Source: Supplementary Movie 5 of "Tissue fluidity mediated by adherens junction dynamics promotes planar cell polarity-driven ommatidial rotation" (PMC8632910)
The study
The authors film the developing Drosophila eye in living pupae, where clusters of photoreceptor cells rotate among surrounding interommatidial cells. They ask what the kinase Nemo does in this process by comparing control, nemo loss-of-function and nemo gain-of-function tissue.

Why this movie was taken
It is a fluorescence recovery after photobleaching (FRAP) experiment. Grey signal is E-cadherin::GFP (knock-in), which marks adherens junctions and so outlines the cells; the photoreceptor clusters carry more E-cadherin than the interommatidial cells. A strip of about 0.8 x 10 µm, covering two adjacent cell boundaries, was bleached by up to about 80%, and the junction between interommatidial cells at its centre was followed. Confocal, 63x objective, five planes 0.6 µm apart, one time point every 20 s; printed clock in min:sec, 00:00 to 43:00. Single panel, no scale bar. Unsure: the supplement says control and nemo loss-of-function, but only one panel is present and its genotype is not labelled; the position of the bleached strip is not marked.

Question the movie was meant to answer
Does E-cadherin signal at a bleached junction change over time, and if so how fast?

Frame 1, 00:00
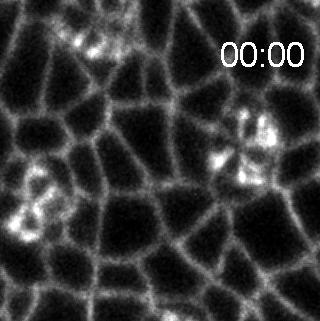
The epithelium of the developing eye is held together by E-cadherin, whose molecules bind partners on the neighbouring cell and connect through catenins to actin, forming an adhesive belt around each cell's apex. Here interommatidial cells form a network of thin, modestly labelled junctions around photoreceptor clusters. Within the clusters E-cadherin is strongly enriched but uneven, concentrated on some contacts between photoreceptors, while the cluster's outer border with interommatidial cells is much fainter. That difference probably lets photoreceptors hold together as a unit while the cluster turns against its neighbours.

A junction looks static, but work in other epithelia shows that its E-cadherin is continually replaced by endocytosis and recycling, delivery of new protein and diffusion along the membrane, while clustered, actin-anchored molecules exchange slowly. Bleaching destroys fluorescence, not adhesion, so returning signal would report unbleached E-cadherin arriving; its speed and extent would indicate how mobile the pool is. Nemo may influence that mobility, but with the genotype unlabelled this panel alone cannot show it.

At this moment the interommatidial belts look continuous, with no junction conspicuously emptied of signal. The tissue is therefore probably in its pre-bleach steady state, although a partial bleach on such dim junctions could escape notice.

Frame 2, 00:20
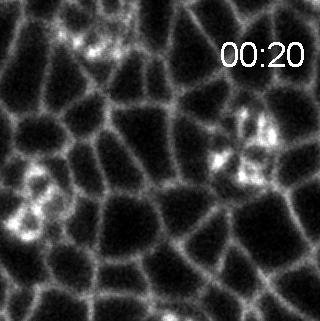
The epithelium holds its adhesive network steady over these 20 seconds: the interommatidial cells keep the same neighbours and the same continuous E-cadherin belts, and no stretch of junction has lost its signal. The tissue therefore still appears to be in its pre-bleach state, and these first two time points probably serve as the baseline against which any loss and return will be judged.

Within the photoreceptor clusters, E-cadherin remains concentrated on the same cell contacts, and the slight changes in brightness there are within what small focus shifts could produce, so they are not evidence of protein moving. A steady total does not mean the molecules are still: if E-cadherin arrives at a junction as fast as it leaves, the belt looks unchanged. That hidden exchange is what bleaching is meant to expose. Cluster rotation takes hours, so its absence here is expected.

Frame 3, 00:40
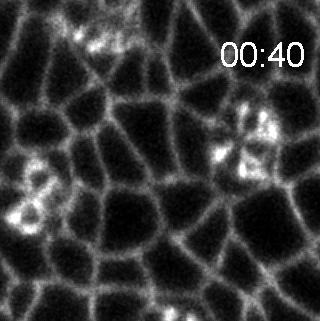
The epithelium moves as one coherent sheet over these 20 seconds: interommatidial cells and photoreceptor clusters shift together by a small fraction of a cell width, with their neighbours unchanged. A shared displacement like this points to movement of the pupa or stage, or slight whole-tissue drift, rather than cells rearranging or a cluster turning, which would require photoreceptors to move relative to the cells around them.

The interommatidial E-cadherin belts remain continuous, with no junction clearly depleted, so the bleach still cannot be placed and no recovery can be read. Within the clusters, the same photoreceptor contacts stay enriched. One patch in the cluster beside the large interommatidial cells looks more compact and brighter, but a small change in focus accompanying the shift could explain that as easily as E-cadherin gathering there. Any later measurement of exchange must follow the junction itself as the tissue moves.

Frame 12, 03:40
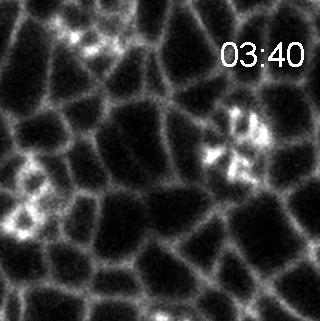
The bleach now falls between 00:40 and 01:00, confirming that the first three time points were baseline. The oblique junction between the two elongated interommatidial cells at the centre of the field abruptly loses about 90% of its E-cadherin::GFP signal, as does the next boundary beyond their shared vertex. The cells have not fused or lost adhesion: the surrounding belts persist, and the pair keeps its combined outline without retracting. Their E-cadherin is presumably still in place, only without fluorescence.

Exchange then begins slowly. The oblique junction is hardly visible through 02:20, but by 02:40 to 03:40 a faint line returns along its old path, at little more than a tenth of its former signal. Unbleached E-cadherin is probably arriving by lateral diffusion or vesicle delivery, but such a faint line cannot say which. After more than two minutes, most of the signal is still missing, consistent with slow delivery along a long bleached stretch or with a largely anchored pool. Photoreceptor contacts and unbleached belts keep their signal, so focus loss is an unlikely cause.

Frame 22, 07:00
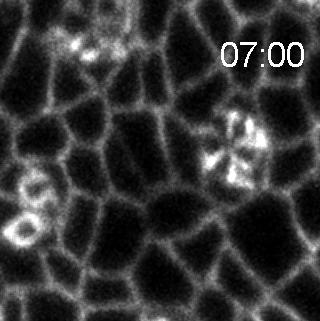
Exchange at the bleached junction continues slowly: more unbleached E-cadherin has reached the contact between the two elongated interommatidial cells, which is now a traceable line along most of its length. It holds only about a quarter to a third of its former signal relative to unbleached belts six minutes after bleaching, so most of its E-cadherin has not been replaced. Those belts hold steady over the interval, so the gain is real exchange rather than sharper focus. The second bleached boundary, beyond the shared vertex, is returning too.

The cells around it are changing shape. The bleached pair narrows modestly while the slim cell above it broadens. Beside the lower-left photoreceptor cluster, an interommatidial cell elongates away from the eye cells, and the short contact just beyond its tip shrinks almost to a four-way vertex, without a clear neighbour exchange yet. Pulsed medial actomyosin contraction, as seen in other epithelia [PMC4445457], is a likely cause. Adhesion is therefore holding while junctions lengthen and shorten, and these length changes can concentrate or dilute E-cadherin independently of turnover. The two bright rings in that cluster separate visibly, but a focus change could explain this.

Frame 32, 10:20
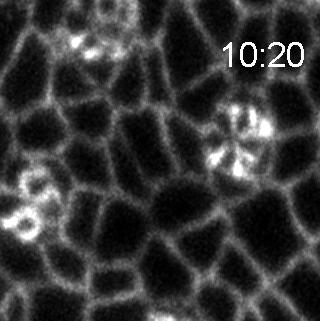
Unbleached E-cadherin keeps accumulating slowly at the contact between the two elongated interommatidial cells. Its faint line changes little until about 08:40, then becomes continuous and easier to follow by 10:20, yet stays dimmer than neighbouring belts roughly nine minutes after bleaching. This slow, incomplete replacement supports a pool dominated by stably anchored molecules. The line shows no obvious front advancing from its ends, so diffusion from the vertices and delivery along its length both remain possible. The left cell of the pair also narrows, especially near its upper end, so reshaping of the junction may contribute to the gain.

Beside the lower-left photoreceptor cluster, the elongated interommatidial cell shortens and its tip draws back. The nearly closed contact beyond it lengthens again, so the same cells remain neighbours. That reversal fits pulsatile actomyosin tension rather than a committed neighbour exchange. In the right-hand cluster, E-cadherin resolves into clearer radial contacts, possibly through focus alone; no rotation is evident.

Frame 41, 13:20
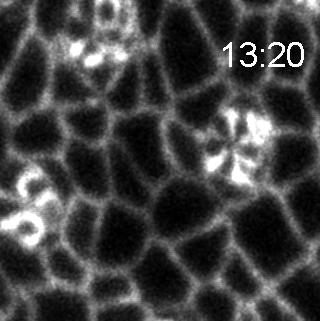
Replacement of E-cadherin at the bleached contact has slowed to a near standstill: the line between the two elongated interommatidial cells stays continuous but holds at a little under 40% of its former signal relative to unbleached belts from 10:20 to 13:20. The second bleached boundary, by contrast, keeps gaining and reaches more than half. The readily exchanging fraction therefore either differs between contacts or reaches this longer junction more slowly, and the remainder is probably exchanging slowly.

The junction's cells keep reshaping without changing partners. The left cell tapers further at its upper end as its partner broadens there, while the large interommatidial cell below them expands and rounds up and several small cells near the lower-left photoreceptor cluster shrink. Such offsetting area changes fit pulsed actomyosin contraction, with neighbours taking up the slack.

In the right-hand cluster, two separate E-cadherin patches appear to merge into one broad patch by about 12:00. At 11:00, however, the whole tissue brightens by about 15% in one step, dark cell interiors included, which points to a detection change and makes the brightest contacts spread. Photoreceptor E-cadherin need not have moved. The radial contacts keep their orientation, so rotation is not evident.

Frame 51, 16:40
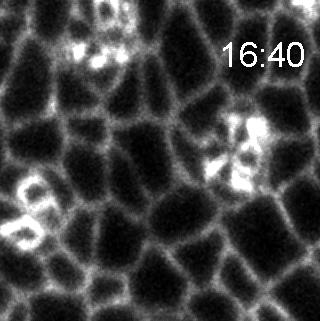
The interommatidial cells begin to change partners. Beneath the upper cluster, the triangular cell beside the tall cell and the cell to its right had met the small wedge-shaped cell above and the small cell at the pair's upper left at what was essentially a four-way vertex. Between about 14:40 and 16:40 that vertex draws out into a new contact joining the two side cells, so the wedge-shaped cell and the small cell are pulled apart. Adhesion is thus being built between new neighbours in minutes, probably driven by unequal junctional tension.

Around it, the apical surfaces keep trading area. The small cell at the pair's upper left flattens progressively, and E-cadherin on the short contact of the tall cell above, already enriched at 13:20, brightens further from about 14:40, perhaps concentrated as the membrane is compressed.

Exchange at the bleached contact stays on a plateau: about fifteen minutes after bleaching, the line is continuous but holds near 40% of its former signal relative to unbleached belts. That fits a largely stable E-cadherin pool, at least over this interval.

In the right-hand cluster, the broad patch resolves into a compact patch and a ring beside it. Focus may contribute; rotation is still not evident.

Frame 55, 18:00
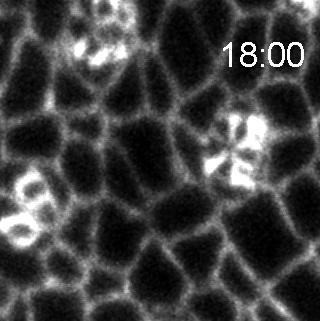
The bleached contact remains on its plateau: the line between the two elongated interommatidial cells is continuous but gains no clear E-cadherin, and nearly seventeen minutes after bleaching it still carries about 40% of its former signal relative to unbleached belts. The missing fraction is probably held in complexes that exchange over longer times.

The contact between two tall cells near the upper edge loses about two thirds of its E-cadherin::GFP between 17:40 and 18:00, while the contacts on either side of those cells stay bright. General focus loss would not spare its neighbours, and removing so much E-cadherin from a whole contact within 20 seconds is unlikely. The loss is as abrupt and confined as the first bleach, so a second bleach is the likeliest cause; the tall cells show no separation.

The sheet shifts and returns together, so this is movement of the whole tissue or pupa. The new contact beneath the upper cluster is held. The E-cadherin-rich short contact beside the tall cell on the upper left stays bright, so that enrichment is more than a brief fluctuation.

In the right-hand cluster, the compact patch lengthens along its contacts and the ring beside it fades, possibly through changing focus; the radial contacts show no clear rotation.

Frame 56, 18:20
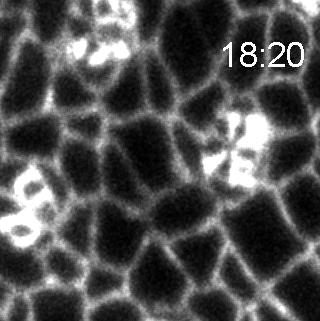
The tissue brightens everywhere at once: interommatidial belts and all the photoreceptor clusters gain about 25% in E-cadherin::GFP signal within 20 seconds, with no change in neighbours or cluster orientation. Dark cell interiors brighten as well, so a change in detection is the likely cause rather than better focus or synchronous delivery of E-cadherin to every cell. The hole in the lower-left cluster's upper ring and the gaps in the right-hand cluster therefore narrow because the brightest contacts saturate and spread, not through photoreceptors constricting or E-cadherin filling them.

The bleached contact between the two elongated interommatidial cells looks clearer too, but no more so than its unbleached neighbours, so this is not further exchange and the plateau reading stands.

The contact between the two tall cells near the upper edge is the exception. It dims further, to less than a fifth of its level before 18:00 relative to unbleached belts, while everything else brightens. That is as deep as the loss at the first bleached contact and strengthens the case for a second bleach, probably caught partway through at 18:00. The cells show no sign of separating, so their adhesion is presumably intact beneath the lost fluorescence.

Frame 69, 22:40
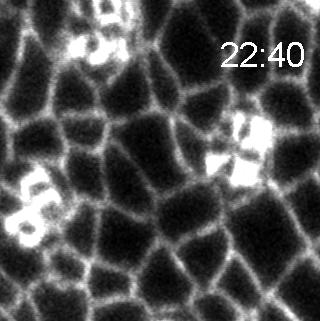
Unbleached E-cadherin now returns at two contacts. The contact between the two tall cells near the upper edge, nearly empty at 18:20, climbs to about a third of its earlier level by 22:40, much the same pace as the first bleached contact showed after its bleach. A gradual return along the old path fits exchange after a second bleach better than a tilted junction. The line between the two elongated interommatidial cells also gains a little relative to unbleached belts and reaches nearly half its former signal about 21 minutes after bleaching, so slow exchange is probably continuing.

The new contact beneath the upper cluster lengthens further, so that neighbour exchange is being completed rather than reversed. The left cell of the pair broadens toward its lower end, and the small cell at its upper left, earlier flattened, re-expands, as expected for pulsed contractility. E-cadherin enrichment on the short contact beside the tall cell fades after about 21:00 as that contact lengthens, as expected if compression had concentrated it.

In the lower-left cluster, the upper E-cadherin ring gradually opens on one side while a diagonal photoreceptor contact stays bright, through either remodelling or changing focus. No cluster clearly rotates.

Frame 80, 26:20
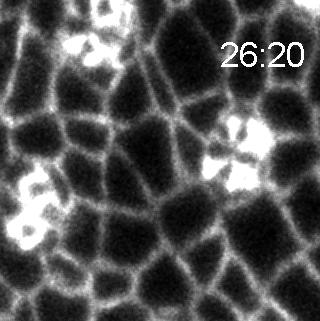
The bleached contact remains near its plateau while the cells that share it change shape. Almost 25 minutes after bleaching, its E-cadherin line is continuous down to the lower vertex but holds at about half its former signal relative to unbleached belts, as expected if much of the original E-cadherin is held in stable complexes. The contact between the two tall cells near the upper edge continues to regain E-cadherin and is easier to trace, with the cells still joined.

The right cell of the pair narrows progressively at its lower end, mainly from about 24:40. Its border with the small cell beside the right-hand cluster, previously bowed, straightens as that neighbour widens below. The slim cell above also narrows, while the large cell next to it extends downward. These reciprocal changes fit shifting actomyosin tension, probably with neighbours accommodating one another; straightening could reflect higher junctional tension or a smaller pressure difference. The pair keeps its partners through this reshaping, and the contact newly made beneath the upper cluster persists.

The right-hand cluster keeps its arrangement of E-cadherin-rich contacts, with no clear rotation.

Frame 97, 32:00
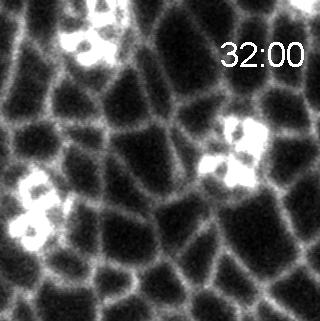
The cells around the bleached contact complete another round of apical reshaping without changing partners. The small cell beside the right-hand cluster, which had widened below, pinches to a narrow wedge at its lower end from about 29:20, and the small cell at the pair's upper left flattens again after its earlier re-expansion. This repeated, reversible behaviour strengthens the case for pulsed actomyosin contraction.

Below the pair, the rounded interommatidial cell narrows as the triangular cell beneath it extends toward the right-hand cluster. E-cadherin, already enriched near the upper end of their border, condenses there at about 27:20 to 30:40, then spreads out by 32:00 as the border lengthens. Local compression or clustering followed by dilution could explain this, though a membrane fold is possible.

The bleached line gains slightly, from about half to nearly 60% of its former signal relative to unbleached belts, about 31 minutes after bleaching. All belts have softened together, but its length has hardly changed and the second bleached boundary shows no parallel rise, so slow further exchange is the likelier reading. No cluster clearly rotates.

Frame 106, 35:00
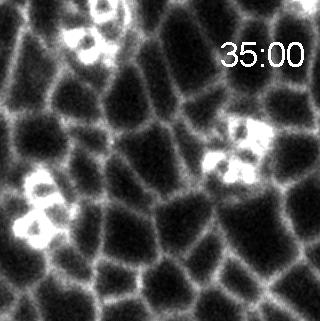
The interommatidial cells reverse several of their recent shape changes without exchanging partners. The small cell beside the right-hand cluster reopens from its pinched wedge, the slim cell above it broadens, and below the pair the rounded cell widens as the triangular cell draws back. Near the lower-left cluster, the rounded cell above it expands while its neighbour toward the pair narrows. These paired gains and losses again suggest pulsed actomyosin tension, with adhesion keeping the sheet intact.

On the lower-left cluster's border, a short E-cadherin-rich rod shortens to a compact spot by 34:40 to 35:00. The photoreceptor clusters dim in one step at 33:40 while the interommatidial belts hold, as if the imaged planes had shifted slightly, so tilt or focus could account for the rod's change as well as shrinkage or removal of E-cadherin.

Both bleached contacts gain a little relative to unbleached belts, and the line between the two elongated cells stands at about two thirds of its former signal almost 34 minutes after bleaching. Slow exchange may be continuing, but the same plane shift makes part of the gain uncertain. No cluster clearly rotates.

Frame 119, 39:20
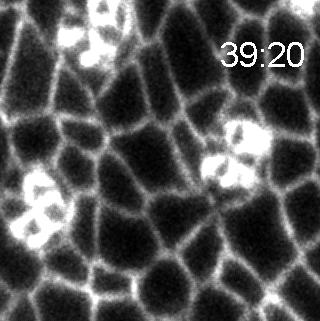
The interommatidial cells keep trading apical area, and one group nears a change of partners. The triangular cell beneath the pair reaches the edge of the right-hand cluster, shrinking the contact between the previously rounded cell and the large cell on its other side almost to a four-way vertex by 39:00. The left cell of the bleached pair broadens, the cell below it expands, and the previously rounded cell tapers, consistent with pulsed actomyosin tension.

Nearly 38 minutes after bleaching, the pair's shared E-cadherin line is continuous and approaches several neighbours in brightness, though not the brightest belts. Relative to unbleached belts it stays near two thirds of its former signal, and the contact itself has shortened by about 5 to 10%, so this interval gives little evidence of new exchange; most belts simply sharpen.

Lower in the tissue, E-cadherin stays strongly enriched on the short contact between a small cell and the rounding cell beside it, perhaps because the contact remains compressed. The compact spot on the lower-left cluster's border becomes an extended rim again, which weakens the removal explanation. In the upper cluster, a ring splits into two patches, through remodelling or tilt. No cluster clearly rotates.

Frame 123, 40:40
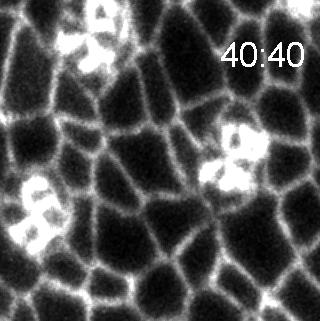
The epithelium mostly holds its state over these 80 seconds. The E-cadherin line at the bleached contact stays continuous between the two elongated interommatidial cells and gains only slightly relative to unbleached belts about 39 minutes after bleaching, while the contact shortens a little; so brief an interval cannot separate slow exchange from compression.

The sheet shifts sideways and back around 40:00, probably through movement of the pupa. By 40:40 the upper cells and the photoreceptor clusters lie slightly closer to the cells beneath them, and the right cell of the pair shortens a little along its length. Below, the small cell beside the rounding cell gains some apical area, and their shared contact stays E-cadherin-rich. Mild tissue deformation or pulsed tension could cause this. At the edge of the right-hand cluster, the triangular cell and its neighbours remain balanced near a four-way vertex, so which cells touch there cannot be resolved yet.

In the right-hand cluster, the E-cadherin bridge between upper and lower patches varies from one time point to the next, so it is not evidence of remodelling. The clusters keep their orientation.

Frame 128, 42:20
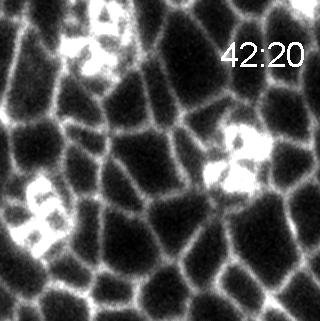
Interommatidial cells at the edge of the right-hand cluster now appear to change partners. From about 41:20 the triangular cell's tip broadens and meets the cell at the cluster's rim, while the previously rounded cell and the large cell below the cluster, whose contact had shrunk to a four-way vertex, are separated. The new contact is still short and dim in E-cadherin, as a freshly made one might be, so the exchange could yet reverse.

The E-cadherin belt between the large cell and its outer neighbour becomes more uneven. A broad, mildly bright stretch sharpens into a short, intense segment by 41:40, then persists through 42:20. Adjoining belts do not brighten to match, so focus explains this poorly. E-cadherin may be clustering locally, but delivery or a small fold standing upright in the imaged planes could look the same.

Elsewhere the sheet sways as a unit, probably through movement of the pupa. The bleached contact brightens slightly relative to unbleached belts about 41 minutes after bleaching but also shortens, so concentration may explain it. In the right-hand cluster, the gap within the lower right E-cadherin patch fills in, through redistribution or focus; the cluster does not clearly rotate.

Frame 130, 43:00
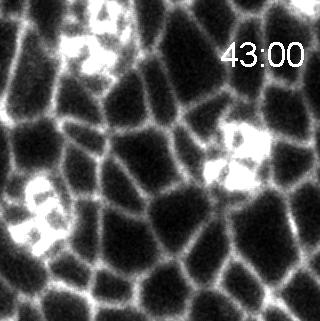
The epithelium ends the recording with its adhesive network continuous, and the bleached contact changes little over these last 40 seconds. Its E-cadherin line is close to several neighbours in brightness, at about 80% of its former signal relative to unbleached belts, but the contact is now also nearly a fifth shorter than at the start. Over the whole movie, unbleached E-cadherin did return, visibly within minutes, then held near 40% for several minutes and crept upward afterward, part of the late rise probably reflecting concentration as the contact shortened. That suggests a mobile fraction alongside a slowly exchanging one, probably anchored or trapped in the membrane. The unlabelled genotype leaves Nemo's role open.

The E-cadherin-rich segment beside the large cell below the right-hand cluster persists, so it is more than flicker, though a fold is still possible. The triangular cell keeps its short contact with the rim of that cluster, and the cells on its two sides stay apart, so the exchange of partners holds for these last time points. The contact made earlier beneath the upper cluster also endures. No cluster clearly rotates.

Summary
E-cadherin couples the cells of the developing eye at their apices, joining interommatidial cells into a thin adhesive network around E-cadherin-rich photoreceptor clusters. Adhesion persists while its molecules are exchanged, and bleaching exposes that exchange.

The junctions were steady from 00:00 to 00:40. At 01:00 the contact between the two elongated interommatidial cells had lost about 90% of its signal, though the cells stayed attached. Relative to unbleached belts, it regained about a quarter to a third by 07:00 and 40% by 10:20, held there until about 20:00, then crept to half by 23:00, two thirds by 35:00 and about 80% by 43:00. The second bleached boundary reached about 60% by 14:00 and stayed near that level until 33:00. This fits a mobile fraction plus a pool exchanging slowly.

Interommatidial cells meanwhile repeatedly narrowed and broadened, probably through pulsed actomyosin contraction, and in at least one place changed partners. No cluster clearly rotated, as expected for a process that takes hours.

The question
This movie answers it largely. E-cadherin signal does return at the bleached junction, over minutes to tens of minutes. Loss falls between 00:40 and 01:00; return is visible from 02:40, and 07:00, 10:20, 23:00 and 43:00 show its slow progress.

Raw brightness is not comparable throughout, because the whole tissue, dark interiors included, brightens by about 15% at 11:00 and 25% at 18:20; comparison with unbleached belts in the same frame removes this. The contact is nearly a fifth shorter at 43:00 than at 00:00, and after 35:00 brightness times length hardly rises, so much of the last gain may be concentration. Two routes, diffusion and an endocytosis-dependent one, are known in fly embryonic and wing epithelia, alongside an immobile fraction [PMC4760304]; this movie does not separate them. In cultured cells about half of immobile E-cadherin is trapped rather than adhesive [PMC4728362], so slow exchange is not proof of anchorage. With one panel of unlabelled genotype, Nemo's effect is not addressed.

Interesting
First, the contact between two tall cells near the upper edge loses about two thirds of its signal within one 20-second step at 18:00, falls below a fifth at 18:20 and returns to about a third by 22:40 and roughly 60% by 43:00, while neighbouring contacts stay bright. A second bleach is much the likeliest cause; acquisition records would settle it. If so, its similar pace is a useful repeat of the first measurement.

Second, neighbours change. Beneath the upper cluster a four-way vertex opens between about 14:40 and 21:00 into a new contact that lasts to the end; I am confident of this. At the edge of the right-hand cluster, the triangular cell appears to part two neighbours from about 41:20; I am less sure, because the new contact is short and dim. Such exchanges might help clusters turn among interommatidial cells, but no turning is seen here. Imaging myosin with E-cadherin for longer, then inhibiting Rho kinase, would test what drives them.

Third, E-cadherin concentrates on short stretches of junction and disperses again. Beside the upper-left tall cell it peaks near 17:20, fades by 24:00 and rises again near 30:20; on a short contact low in the tissue it is highest when that contact is shortest, as compression would predict. A membrane marker would reveal folds, and photoconversion would distinguish flow from delivery.

